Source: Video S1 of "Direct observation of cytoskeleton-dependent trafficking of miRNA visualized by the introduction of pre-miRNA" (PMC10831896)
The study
The authors microinject fluorescently labelled pre-miRNA, a precursor of microRNA, into living cultured cells and use single-molecule-sensitive microscopy to follow its processing, location and motion.

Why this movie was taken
To view single miRNA particles and actin filaments in the same living, untreated COS7 (monkey) cell. Red: let-7a-1 miRNA labelled with Cy5, introduced as pre-miRNA; particle tracking was done 60 min after injection. Green: actin filaments, labelled with microinjected tetramethylrhodamine phalloidin. The green channel is one averaged image laid under the red movie, so it does not report changes in actin over time. Single panel, inclined-sheet (HILO) illumination, 100× objective; tracking images were taken at 50 ms per frame. Playback is stated as 19 times faster than real time. No clock or scale bar is visible in the frames supplied.

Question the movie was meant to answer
How do single miRNA particles move in a living cell, and does their motion bear any relation to actin filaments?

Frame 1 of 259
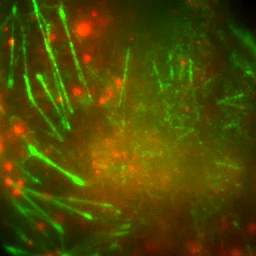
This adherent COS7 cell carries let-7a-1 RNA among actin filaments that brace it against its substrate. Pre-miRNA is normally cut by Dicer in the cytoplasm, and one strand is then loaded into Argonaute to silence matching mRNAs. Small complexes could diffuse freely, while those bound to larger granules or membranes could be confined or carried by motors. Actin could act as a barrier, an anchor or a myosin track, and the experiment asks whether RNA motion bears any relation to it.

The cell has built straight, thick stress fibres along one flank, several with swollen ends that are probably focal adhesions. Its opposite side holds shorter bundles and a finer mesh. Phalloidin stabilises filaments, and this averaged actin image serves only as a fixed map.

About an hour after injection, the Cy5-RNA sits in discrete particles plus a haze over the cell's central region, probably its thicker perinuclear part. Particles differ greatly in size and brightness; the largest probably hold many RNAs, perhaps in endosomes, lysosomes or RNA granules, though defocus also enlarges spots. Cy5 alone cannot distinguish precursor from mature miRNA. Some particles overlap fibres, but many lie between them, so a single frame shows neither binding nor transport.

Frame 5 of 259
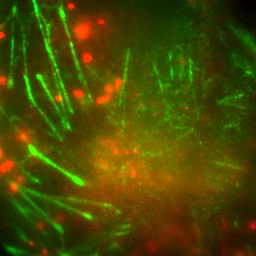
The RNA-bearing bodies in this cell already differ in mobility, which suggests that some are tethered or caged while others move through the cytoplasm. The largest body, the particle below it and the small one beside a stress fibre barely shift, whereas a smaller particle near the largest body moves only a short way. Another particle enters the region and passes the swollen end of a fibre without stopping there. The particle that overlapped the outermost fibre at the start is gone from it by the next frame, and one appears to its side, so if they are the same, that overlap was not lasting binding.

Near the thickest fibre, one body stretches and creeps toward the fibre's end, while the cluster beside it rearranges. Motor transport of vesicles, perhaps on microtubules, or crowded diffusion could do this; unlabelled microtubules leave that open. Several bodies brighten together, more likely from a change in focus than from added RNA.

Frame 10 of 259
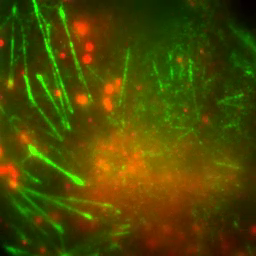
The RNA-bearing bodies alternate between short moves and pauses, as expected for cargoes that intermittently engage motors or escape local traps. One body emerges beside the largest, either splitting from it or coming out from under it, then slows next to the nearly stationary particle below. Near the short fibre, the elongated body swings round like a linked pair and then settles, suggesting two attached cargoes. Between these, another body moves up to the tip of the stress fibre nearest the largest body and settles beside it, a candidate contact. Clustering at the cell's flank may be docking, but overlapping blurred spots do not prove fusion.

The small particle between stress fibres, which I called nearly still, creeps steadily along the fibre direction. Myosin, actin flow or a parallel microtubule could explain this. Another particle appears between thick fibres, steps once and pauses without lying on either. At one swollen fibre end, Cy5 signal now overlaps the actin and stays for several frames as the neighbouring particle disappears; this possible tethering contrasts with the earlier pass-by, though stacking in depth remains possible.

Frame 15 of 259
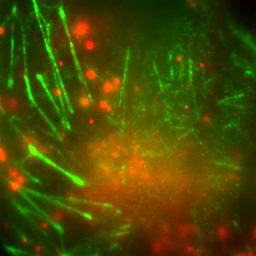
The RNA-bearing bodies keep switching between holding and moving. The body below the largest, nearly stationary until now, leaves just as its newly emerged neighbour settles. It moves toward the cluster by the short fibre, fast at first and then slowing, in one sustained direction, as expected of a motor-driven vesicle released from a tether. Its path roughly parallels the nearby stress fibre but does not lie on it, so a microtubule is at least as likely a track.

The elongated body by the short fibre resolves into two touching particles, supporting the linked-cargo reading. The flank cluster draws together and rearranges, without proving fusion.

Between thick fibres, a small particle goes one way, shifts sideways and comes back, more like diffusion in a confined space than myosin transport, while another particle lower down stays put. The overlap at the swollen fibre end is gone by the next frame, so my suggested tethering there was brief at best, or just stacking in depth.

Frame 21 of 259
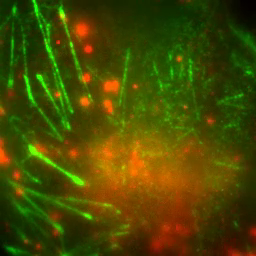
The RNA-bearing bodies are exchanging partners rather than fusing permanently. The flank cluster comes apart: one body appears to head for the large Cy5 mass at the cell margin and merge with its signal, while two separate bodies remain near the fibres. The earlier gathering was therefore probably reversible docking or crowding. Near the short fibre, the neighbouring pair draws closer while the linked pair swivels but stays together.

The small particle between the stress fibres lingers, then advances along the fibre direction farther than its earlier back-and-forth suggested. This weakens my confinement reading and favours episodic transport, by myosin or on a parallel microtubule.

A body emerges near the largest one and reaches a swollen fibre end, while another drifts sideways onto that same fibre farther along. Both could be contacts, but their persistence is untested. Beside the thickest fibre, a body comes into view and holds still off the actin, so immobility does not require visible fibre overlap.

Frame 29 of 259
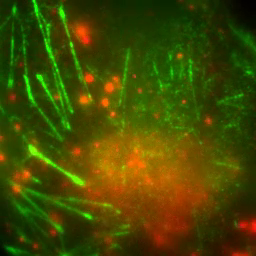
The RNA-bearing bodies make contact with actin, but none of the contacts I had left open lasts. The overlap at one swollen fibre end is lost within a few frames, and the body farther along that fibre edges off it. On the outer flank, another body lingers against a fibre end for most of the interval and then moves away. Weak tethering or crowding at these ends would explain such pauses, though stacking in depth still could too.

Bodies also continue to exchange neighbours. The linked pair near the short fibre stretches and then separates, so I should revise "stays together": their attachment was reversible or they were only adjacent. The body below the largest one repeatedly approaches it and backs off, as if loosely confined.

At the margin, the large Cy5 mass shrinks, perhaps partly by leaving the field, while a body gathers beside one near the lower fibres. Another body moves inward from the edge quickly, then slows and pauses, consistent with motor-driven transport ending in a local trap, though its track is unseen.

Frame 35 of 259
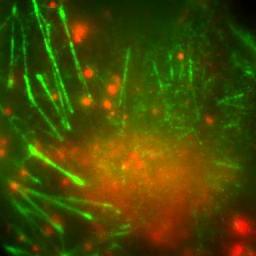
The RNA-bearing bodies in this cell mostly jostle locally while a few travel. The trio below the largest body drifts a short way together while their neighbour beside the stress fibre backs away from them, as if they share a moving patch of cytoplasm or a common tether. The largest body's lobe swings across its underside, suggesting a linked cargo or a deformable compartment. Two bodies among the finer actin mesh barely shift, consistent with caging or anchoring to something unlabelled.

On the far side of the perinuclear haze, a large Cy5-rich body enters quickly, then hovers; a second follows. This again fits transport followed by trapping, but whether they carry many RNAs in endosomes or aggregates is a guess.

The small particle between stress fibres steps sideways to a fibre's edge and stays for several frames, a candidate contact. By contrast, the body I saw holding still beside the thickest fibre fades from its place, through movement or defocus, so that pause was temporary too.

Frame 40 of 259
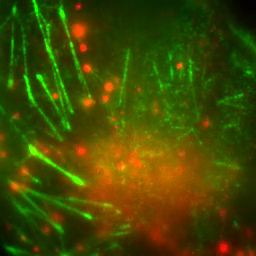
The RNA-bearing bodies are separating and repositioning again. The lobe on the largest body detaches late in the interval and moves toward the particle below, leaving the largest body rounder. This favours a linked or closely stacked cargo over a deformable compartment, though fission of one compartment remains possible.

One body in the finer actin mesh, which I called caged or anchored, holds at first, then steps between the short bundles, roughly parallel to them, and pauses again. Its confinement was therefore temporary; a passing gap in the mesh or a brief motor pull could have released it. By contrast, the small particle at the stress-fibre edge stays put throughout, making it the most persistent contact candidate, though overlap still does not prove binding.

Across the perinuclear haze, one of the two large bodies alternately dims and brightens, then fades while its neighbour stays bright. Movement in depth probably explains this better than loss of RNA. Another body appears at the haze's near flank and holds there, off visible actin.

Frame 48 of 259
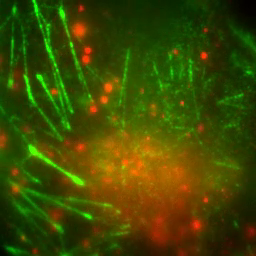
The cell is moving some RNA-bearing bodies over long distances while others stay put. The large body near the margin, across from the stress fibres, travels toward the perinuclear haze in a run, a pause and another run. Such directed inward movement would suit dynein on microtubules, although neither is labelled.

In the finer mesh, the body that had paused between the short bundles turns back and leaves the way it came, while another appears nearby and moves inward past it. The reversal fits a cargo carrying opposed motors, or diffusion in a confined space; the opposed movements side by side argue against bulk actin flow carrying both.

Below the largest body, the detached particle and its neighbour stay apart at first, then draw close late, another reversible association. The body at a stress fibre's tip slips past it and uncovers a diffuse round patch in the actin map beside the tip. That patch could be loose actin, or phalloidin held in the body's own compartment, since the map is averaged over time. The small particle at another fibre's edge now creeps slightly, weakening the case for a fixed contact. A faint particle lies on a short bundle for several frames, a new candidate contact.

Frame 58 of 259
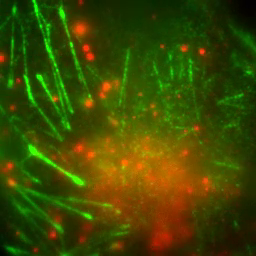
The RNA-bearing bodies show their closest relation to actin so far, in two places. The small particle at the stress-fibre edge holds, steps along the fibre and pauses again, still overlapping it. Myosin-driven movement would fit, but so would a microtubule running alongside, so the case against fixed contact strengthens while the case for guided motion grows. Farther over, the body I saw slip past a fibre tip comes back early and stays there throughout, a better tethering candidate than earlier brief overlaps; stacking in depth remains possible.

Below the largest body, the touching pair opens a gap midway, then closes it and swivels, so the members are loosely linked at most. By the short fibre two neighbours stay apart and then close up late.

Across the perinuclear haze, the large margin body fades first. The smaller one nearby moves outward, dims and brightens strongly, then gives way to two weaker particles that drift inward. Such swings suggest movement in depth; the final pair could be a split cargo or separate arrivals.

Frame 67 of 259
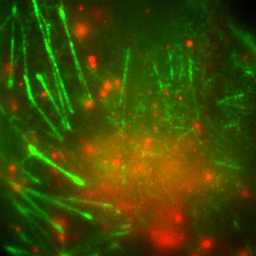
The RNA-bearing bodies still show a hold-then-move pattern, and it splits my two best actin candidates. The body at the stress-fibre tip stays there throughout, which strengthens the case for tethering, although stacking in depth remains possible. The small particle at the other fibre's edge holds briefly, then leaves to the far side, so whatever guided or held it was reversible, if it was a real contact.

Below the largest body, the touching pair separates more widely than before: the lower member moves off and drifts part-way back, then the upper one joins it. They may share a flexible link or a common track, but repeated chance encounters are possible.

Near the marginal Cy5 mass, one body enters and stops, while another appears at the haze's edge, hovers, then moves quickly outward. Motors on microtubules would suit that delayed run. Beside the perinuclear haze, two bodies give way to a single spot that drifts away from the haze and dims, then comes part-way back; docking or overlap is as plausible as fusion.

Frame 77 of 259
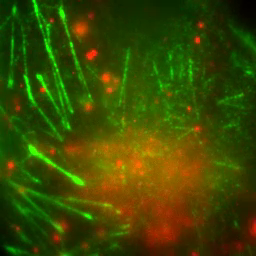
The RNA-bearing bodies now show coupled movement most clearly in the pair below the largest body. Its members stay in contact, tilt one way, then swing through a large angle and shift together toward the largest body, mostly late. This strengthens the flexible-link reading over repeated chance encounters, perhaps two endosomes or granules attached to each other or to one motor-driven carrier. Their neighbours by the short fibre instead loosen: the lower body separates and circles beneath the brighter one.

At the stress-fibre tip, the body remains close but edges just beyond the actin end, so loose tethering or caging fits better than rigid binding. The small particle that left the other fibre brightens and returns to its edge, so "leaves" was too final.

In the finer mesh, one body holds, then steps late toward the haze. Beside the haze, another dims, reappears and smears away from the cell centre, consistent with movement partly in depth.

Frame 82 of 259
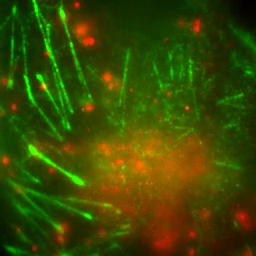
The RNA-bearing bodies are converging on one another, and any actin contacts are mixed. The linked pair below the largest body carries on toward it, faster late, and swings side by side until its signal nearly touches the largest body. That sustained joint motion supports a shared carrier or flexible link, perhaps pulled by a motor. Two bodies on the far side of the mesh also draw together early and stay paired, still with separate lobes, so docking fits better than fusion.

At the meeting point of two short bundles, a body holds, then shifts toward the haze and fades; tethering there was reversible, if real. The bodies at the stress-fibre tip and the other fibre's edge remain, and a small particle gathers beside the first. Another particle pauses between thick fibres, then crosses sideways onto one, which is unlike myosin transport along it.

At the margin, a large RNA-rich body enters quickly, then slows and lengthens, again consistent with transport ending in a trap.

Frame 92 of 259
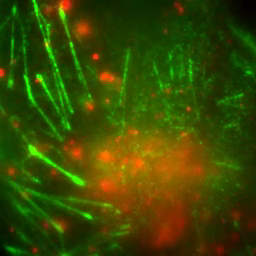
The linked pair below the largest body breaks up, so its link was weaker than I argued. One member merges its signal with the largest body, while the other moves steadily toward the cluster by the short fibre, then stops in open cytoplasm between fibres. Such a run and stop fits a motor-driven cargo being released and then caught. A large RNA-rich body enters at the edge, approaches the largest one, then backs off and overlaps a swollen fibre end, which is too brief to call tethering.

Actin contact looks stronger elsewhere. The small particle on the other fibre's edge advances along it to its swollen end, again suggesting guidance by myosin or a parallel microtubule. The particle that crossed onto the thickest long fibre holds on it, then shifts along it toward the cell's edge late. A particle appears on a short bundle beside the haze, close to where an earlier one held, and stays, hinting at a recurrent trapping site. The stress-fibre-tip body persists.

Beyond the mesh, the paired bodies part early: one leaves outward while the other holds, then follows late, so their docking was reversible. The marginal body brightens and dims repeatedly before fading, probably by moving in depth.

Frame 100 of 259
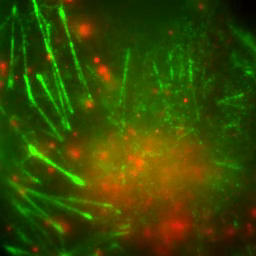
The RNA-bearing bodies move along actin without being firmly held by it. On the thickest long stress fibre, the particle pauses, slips briefly to the fibre's side, then jumps and creeps back over the stretch it had just covered. Reversal on one line could be alternating motors on the fibre or on a microtubule running alongside, or constrained diffusion; a single myosin would not explain it. The small particle that reached the neighbouring fibre's swollen end lets go early, drifts sideways and ends beside the next fibre, so that end was not a lasting anchor. The stress-fibre-tip body again stays put.

By the short fibre, two bodies stay in contact and swing together, mainly late, suggesting a link, though the last such pair separated. In the finer mesh, one body holds, then steps away from the haze. The particle on the short bundle beside the haze stays for most of the interval, then fades, so trapping there is again temporary.

Within the haze, smaller bodies gather around a central one and remain clustered as two neighbours dim. At its far flank, diffuse Cy5 gives way to a bright focus, more likely a body moving into the illuminated plane than newly assembled RNA.

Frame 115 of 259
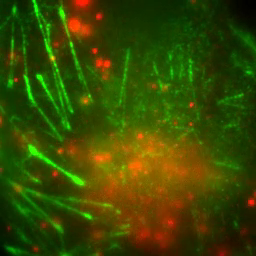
The RNA-bearing bodies again come together and part without clear fusion. A large body enters beside the largest one, another follows, and their signals briefly merge before three separate bodies reappear. One overlaps a swollen fibre end on the way and leaves, so contact there is transient. Below them, the touching pair turns side by side late while its upper neighbour moves away, as loosely linked cargoes might.

On the thickest long fibre, the particle now shifts back and forth, if it is the same one, which weakens my reading of guided advance and suits constrained diffusion or alternating motors. A small particle holds at another fibre's swollen end for several frames, then disappears, while the long-lived stress-fibre-tip body edges sideways off the actin. Loose tethering or caging therefore remains likelier than rigid binding.

Beside the haze, two small bodies appear in the mesh and pause. The bright focus at the far flank disperses early, supporting movement in depth over RNA assembly.

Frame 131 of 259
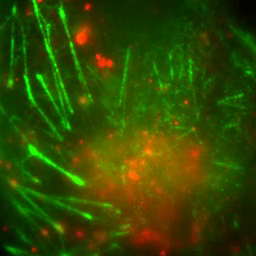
The RNA-bearing bodies are regrouping beside the stress fibres while a compact cluster in the perinuclear haze opens up. The upper neighbour of the touching pair comes back and joins it as a tight trio, with its separate lobes still visible, so I should revise "moves away": this association re-forms. The large body that had entered and stopped beside the largest one moves late toward the trio, while the largest body itself stays where it has always been, dimmer and blurred. The two were therefore only stacked side by side, and the sudden departure after a pause suits a motor taking hold or a local trap letting go.

Within the haze, the central body turns, stretches and resolves into separate foci, probably adjacent compartments spreading apart, though fission is possible.

Actin contacts remain mixed. The particle on the thickest long fibre shifts off it early, returns to its edge and later fades. The stress-fibre-tip body stays beside the actin. Late on, a small particle appears where two short bundles meet, a spot occupied earlier, supporting a recurrent trapping site. In the mesh, a nearby particle wanders back and forth, as in confined diffusion.

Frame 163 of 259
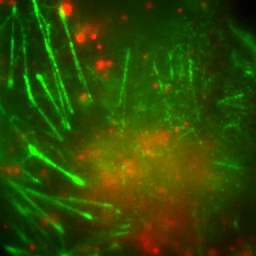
The cell brings one RNA-bearing body through the finer actin mesh toward the perinuclear haze, while another holds against a short bundle. The traveller wanders sideways and back at first, then steps inward from mid-interval with a pause between moves, and ends beside the holder. This suits intermittent motor transport or biased movement through mesh gaps. The holder steps onto the bundle early and stays, making it a good tethering candidate, whereas the particle at the bundle junction is gone almost at once. Across the cell, a body that has sat where the lower stress fibres converge since the start moves off toward the edge early and leaves that site empty, so even a long association with actin is reversible.

Large RNA-rich bodies crowd in around the largest one early, then disperse; one overlaps a swollen fibre end late. The large body that was approaching the trio stops short, backs off, fades and is bright again later, by moving in depth or by replacement. The trio becomes a pair as its top member leaves toward that body and pauses, returning only briefly.

The body beside the stress-fibre tip persists, still suggesting loose tethering or caging. In the haze, the central cluster spreads and dims, while a flank focus sharpens and then fades, more likely a passage through the focal plane than RNA assembly and loss.

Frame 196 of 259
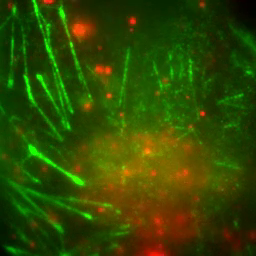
The RNA-bearing bodies keep swapping partners, while actin-related motion looks more parallel than attached. A body leaves the side of the large sharp one, joins the pair below as a row of three, then passes round the pair and ends apart toward the haze, pausing between fibres, if it is one body throughout. Such brief pairing fits weak docking or shared trapping sites better than fusion. The large sharp body swings between the dim largest one and the pair as other large bodies come and go, and by the end the place holds one broad, blurred signal, probably overlap at different depths.

A small particle starts on the neighbouring stress fibre and, if it is one particle, runs toward the tip while veering off it. A microtubule alongside explains that better than myosin on the fibre. The body at that tip creeps slowly onward, roughly in line with the fibre, so tethering there yields or is only caging.

In the mesh, the pair at the short bundle separates: one member shifts sideways and holds near the meeting point of the bundles, while a second moves off along the bundle and then away from the haze late. They pass close together, so which is which is uncertain. Within the haze, clustered signal resolves into scattered foci.

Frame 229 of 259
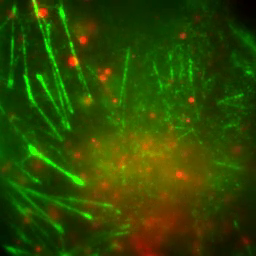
The cell shows its clearest actin-aligned run so far. A large RNA-rich body enters from the edge over a swollen fibre end, then travels fast along that stress fibre, covering about half its length in some ten frames with one pause, and stops still overlapping it. Myosin transport, or a parallel microtubule ending in a trap, would fit; in animal cells actin generally supports short-range movement, whereas microtubules carry cargo both short and long distances [PMC4071412]. It is a separate body from the one beside the largest, whose broad signal resolves almost at once into a sharp body with haze behind it, supporting overlap at different depths. That sharp body backs toward the edge as the runner passes, then returns late.

The body at that fibre's tip comes back to it, so I should revise "creeps slowly onward": loose tethering or caging fits better. A small particle holds at the lower end of the short fibre, then vanishes midway, so that contact was brief.

In the mesh, one body holds, then moves steadily and nearly straight toward the perinuclear haze, as dynein cargo might, while another reverses away from it. The touching pair swivels, and a fainter particle joins it, with separate lobes, which suggests docking rather than fusion.

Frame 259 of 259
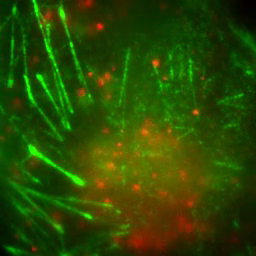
The RNA-bearing bodies end the movie still making short-lived contacts with actin. The large body that ran along the stress fibre edges back, then jumps along the same line toward the swollen end; a similarly large body, probably the same one, next appears beside that end and leaves at the cell's edge. A run, a pause and a return on one line suit a cargo with opposed motors: most organelles move both ways on microtubules, using kinesin and dynein [PMC9452499]. A microtubule alongside therefore explains it more easily than myosin on the fibre. The body at the same fibre's tip stays for most of the interval, then shifts sideways off it late, again more like loose tethering or caging.

In the mesh, one body apparently moves inward, holds just short of a bundle and reaches its end late; another steps toward the haze early, then lingers. Run-and-pause motor transport fits both. By the short fibre, the touching group strings into a column and then reopens as separate bodies, supporting docking over fusion.

Within the haze, one bright body fades as others sharpen, probably by moving in depth, and one holds for several frames off visible actin. Cy5 overall is about 40% dimmer than at the start, mostly through bleaching, probably, so the duller particles need not have lost RNA. Overlap with stress fibres is no commoner than chance would give, so actin is at most an occasional obstacle, anchor or guide, and unlabelled microtubules remain a plausible track.

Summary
This COS7 cell keeps its RNA-bearing bodies in a crowded cytoplasm, where they alternate between local jostling, pauses and occasional runs. Known biology suggests that precursor is cut by Dicer and mature strands join Argonaute, but Cy5 shows neither step. The largest bodies probably carry many RNAs, perhaps in endosomes or granules. No clock is visible, so times are frame numbers; 19-fold speed at an ordinary 15–30 frames per second would put displayed frames roughly 0.6–1.3 s apart, too slow to follow fast diffusion.

By frames 5–15, some bodies barely shifted while others made short directed moves, and one settled at a stress-fibre tip, where it stayed, with small excursions, until about 250. In frames 21–48, clusters formed and came apart, and a large body moved from the margin toward the perinuclear haze. A pair near the largest body moved together in frames 67–82, then split by 92. Other large bodies came in beside the largest one from 105 onward. One ran along a stress fibre between 209 and 220, stopped, and went back along it by 235. The central haze persisted but, like Cy5 overall, dimmed by about 40% from its peak, mostly through bleaching, probably.

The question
The movie answers partly. It clearly shows mixed motion: confinement, wandering, pauses and runs, often in one trajectory (5–48, 131–163). It does not show that these are single RNAs, since large bodies probably hold many.

No general relation to actin appears. Cy5 spots lie on the traced stress fibres in about 17–24% of detections, no more than when the actin map is displaced (23–26% on average), and longer steps on fibres are no better aligned with them than under displaced maps. Individual cases remain suggestive: aligned movement at 48–58, 82–100 and most clearly 209–235, and long association at one tip. Against dependence, bodies pause away from visible actin (21, 92), cross or leave fibres (15, 29, 82), and move oppositely in one mesh region (48). The averaged, phalloidin-stabilised actin map, unlabelled microtubules and limited depth information prevent distinguishing binding, myosin transport, obstruction and chance overlap in any one case.

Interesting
1. RNA-rich bodies repeatedly pair, swing together and separate (48–92, 115–131, 229–259). This could mean reversible docking of vesicles or granules. I am confident of the re-pairing, but less sure of physical links. Endosome, lysosome and P-body markers, three-dimensional tracking and photobleaching-step counts would test this.

2. Two bodies stay near actin for very long: one at a stress-fibre tip (from about 7 to 250), one where the lower fibres converge (1 to about 131). The first follows a continuous path, so this is probably one caged or loosely tethered body rather than a succession of visitors. The actin map also holds a diffuse patch beside that tip, which may be loose actin or phalloidin inside the body itself. My confidence in caging is moderate, in actin binding low. Paxillin labelling, live rather than averaged actin, and latrunculin without phalloidin would help.

3. Directed runs often reverse on nearly the same line: the large body on a stress fibre (209–235), the particle on the thickest long fibre (82–115) and a mesh body (37–48). Others move inward toward the haze (40–48, 144–163, 216–229). Late endosomes and lysosomes move both ways on microtubules through kinesin and dynein [PMC9452499], so such cargo is plausible, with moderate-to-low confidence. Microtubule co-imaging, dynein inhibition and nocodazole would test it; a precursor/mature-strand dual label could show whether processing state changes motion.

